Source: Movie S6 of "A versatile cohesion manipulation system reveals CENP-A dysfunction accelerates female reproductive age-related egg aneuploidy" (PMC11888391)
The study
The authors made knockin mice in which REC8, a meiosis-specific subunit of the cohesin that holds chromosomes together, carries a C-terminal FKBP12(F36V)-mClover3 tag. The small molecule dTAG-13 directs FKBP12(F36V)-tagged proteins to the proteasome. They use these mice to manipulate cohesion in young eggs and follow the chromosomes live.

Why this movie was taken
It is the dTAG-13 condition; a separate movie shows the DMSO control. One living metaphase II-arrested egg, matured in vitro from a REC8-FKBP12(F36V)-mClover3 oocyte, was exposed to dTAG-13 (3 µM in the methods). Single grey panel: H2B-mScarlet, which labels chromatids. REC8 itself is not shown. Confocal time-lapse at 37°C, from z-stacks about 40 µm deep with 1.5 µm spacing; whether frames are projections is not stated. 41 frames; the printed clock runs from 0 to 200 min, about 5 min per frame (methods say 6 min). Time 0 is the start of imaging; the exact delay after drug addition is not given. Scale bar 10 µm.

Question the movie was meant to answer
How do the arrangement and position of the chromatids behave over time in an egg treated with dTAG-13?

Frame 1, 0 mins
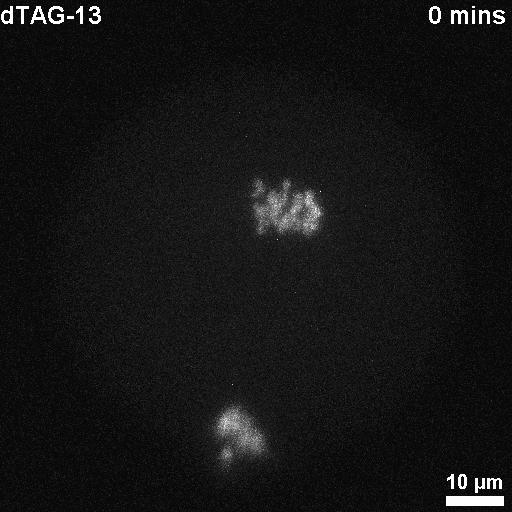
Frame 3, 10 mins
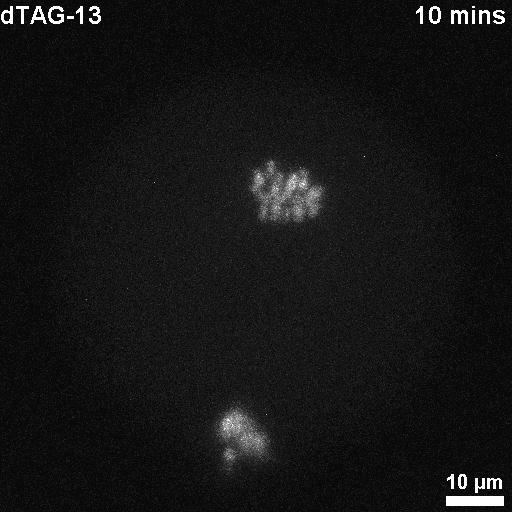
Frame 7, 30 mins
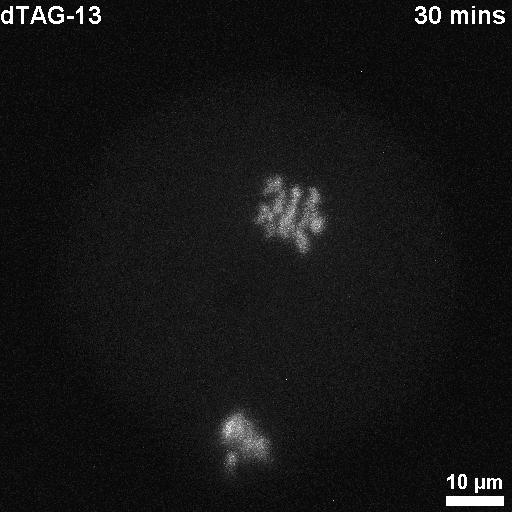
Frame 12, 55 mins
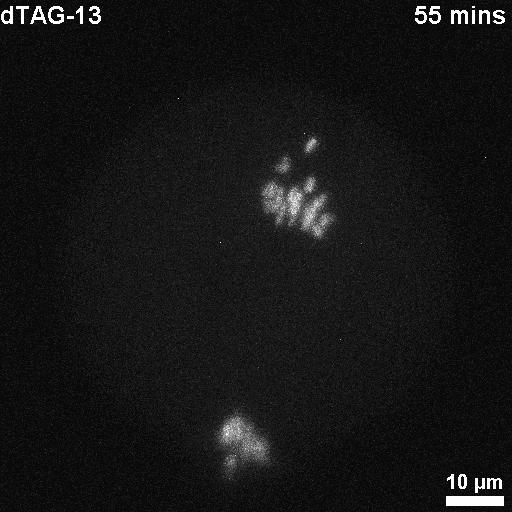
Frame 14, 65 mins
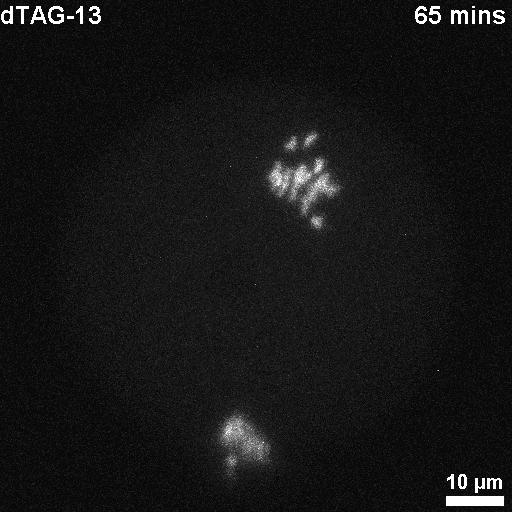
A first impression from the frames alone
Strays appear mainly on the trailing side of a plate that swings back and forth. Across the movie, the side that sheds chromosomes seems to follow the plate's direction of travel. The plate moves toward the polar body at about 15-40 min, and two bodies leave on the far side at 35-40 min. It moves away at 60-85 min, and up to five bodies collect on the near side. It moves back at 95-120 min, and the near side empties while a second far-side body is left behind. It moves away at 135-150 min, and short rods line the near edge at 145 min. It moves back at 160-195 min, and far-side bodies peel off at 165-195 min. The lopsided five-to-one scatter at 95 min may therefore reflect plate motion, not unequal poles. Inference: weakly attached chromatids lag by drag, or stay tied to one pole while the rest of the plate moves. A geometric artefact is possible, because excluding strays shifts the plate's apparent centre the other way, but plate shifts of about 5-9 µm look too large for the loss of a few bodies.

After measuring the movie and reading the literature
Strays do not reliably trail the swinging plate
In one cohesin-depleted mouse egg the whole chromosome group shifts back and forth by several micrometres, but detached chromatids mostly move with it, and they are no more often behind it than chance allows, although they may first break away slightly more often on the trailing side.

What could not be tested comes first: the movie is 2D and shows no spindle poles, so the cause of the motion is inferred. The counts below are from one egg with five full half-cycles.

When REC8 cohesin is removed from a metaphase II egg, sister chromatids part and scatter along the spindle. The first reader proposed that the swinging plate sets the side: strays lag by drag or stay with one pole.

The swing is real. The centre of all chromatin, strays included, moves 3.7, 8.9, 7.4, 3.1 and 3.9 µm in successive half-cycles, more than the slow egg drift of about 2-2.6 µm.

The standing rule fails. Bodies were behind the moving group in 32 of 83 stray-frames and ahead in 51. That fraction is what unrelated motion gives (p=0.87), and a planted rule was detected by the same tests. One phase was misread: at 95-125 min two bodies run ahead of the plate and end 13-17 µm in front, while the far body keeps pace behind.

A narrower remnant speaks for the reader. First escapes lean trailing: 14 of 18 at 4 µm (p=0.017), 9 of 12 at 5 µm (p=0.13), 6 of 9 at 6 µm (p=0.27). Change in imbalance also tracks plate motion (blob r=-0.48 to -0.59, p=0.059 to 0.020), less surely total chromatin (r=-0.36 to -0.49, p=0.13 to 0.048). These p values are uncorrected. A body is scored as born partly because the plate moved off it, which favours this result. It repeats in 0 of 4 testable movies: births 2/3, 16/17, 19/19 and 6/3, and no correlation with total chromatin, although S8 reaches r=-0.32 (p=0.046) with plate position at 4 µm. A fifth movie had almost no strays.

Drag is unlikely. Strays went the same way as the chromatin centre in 45 of 61 links (slope 0.74; none of 1,500 surrogates as high); 16 of 61 went against it. Simplest reading: spindle movement or tilt carries plate and strays together, with independent excursions and returns on top. The DMSO egg also shifts over 10 µm, though mainly as drift and one shift.

PMC9858517 is the nearest paper: it tracked such excursions in 3D and reports about 62% of strays returning. The source paper's Figs 2-5 and S5 give chromatid counts and scattering volume, not side or plate motion. What remains unpublished, as far as I searched, is a possible bias in first escape, which this movie does not establish.

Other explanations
A. Viscous drag (about 2%). Against: two bodies lead the plate, far bodies keep pace, co-movement slope far above 'left in place'. My rough physical estimate puts drag at about 1 µm per 5 min well below a piconewton.
B. Chromatids tied to one pole while the plate slides within the spindle (about 13%). For: birth lean at 4 µm, correlation of imbalance change with plate motion, slopes under 1. Against: leading bodies, no repeat in 4 of 4 testable movies with the total centroid.
C. Measurement geometry as source of the birth lean (about 15%). A body counts as born when the plate moves away from it, and a stray-excluding centre moves the opposite way. For: effects are stronger with plate position than total centroid here, and negative r in S8 and S12 appears only with plate position. Not directly simulated. Out-of-plane tilt can also contribute; untestable in 2D.
D. Lasting inequality of the two poles: not separable. Near side dominates about 80-185 min, far side 20-60 min; five half-cycles in one egg.

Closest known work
PMC9858517 (opened), the nearest: Rec8-depleted mouse MII eggs, 3D tracking of single chromatids, microtubule-driven dispersal; about 62% of misaligned chromatids return to the equator in 3 h in control eggs. Same: scatter, excursion and return. Left as new: only the possible link between side of first escape and plate motion, which is not established here.
PMC3149067 (opened): asynchronous scattering in prolonged mitotic metaphase; no direction rule in passages read.
PMC6680117 (not opened): 3D chromosome dynamics in mouse meiosis II.
PMC4764575 (not opened): leading and trailing sister kinetochores in mitosis; different scale.

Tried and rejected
Egg or stage drift as source of swings: rejected, about 2-2.6 µm and slow. Stray-exclusion artefact as source of swings: rejected, the total centroid shows them. Trailing rule by intensity imbalance and lags -20 to +30 min: zero-lag r=+0.35 with total centroid, weak negatives (to -0.25 for total centroid or plate) at long lags. First positive control was underpowered (p=0.10); replaced by a check at 10 min. 'Strays stay put while the plate moves': rejected for this egg. The rise of about 50% in in-egg signal between 45 and 85 min is unexplained. The p values are uncorrected for the several cut-offs, windows and position measures tried.

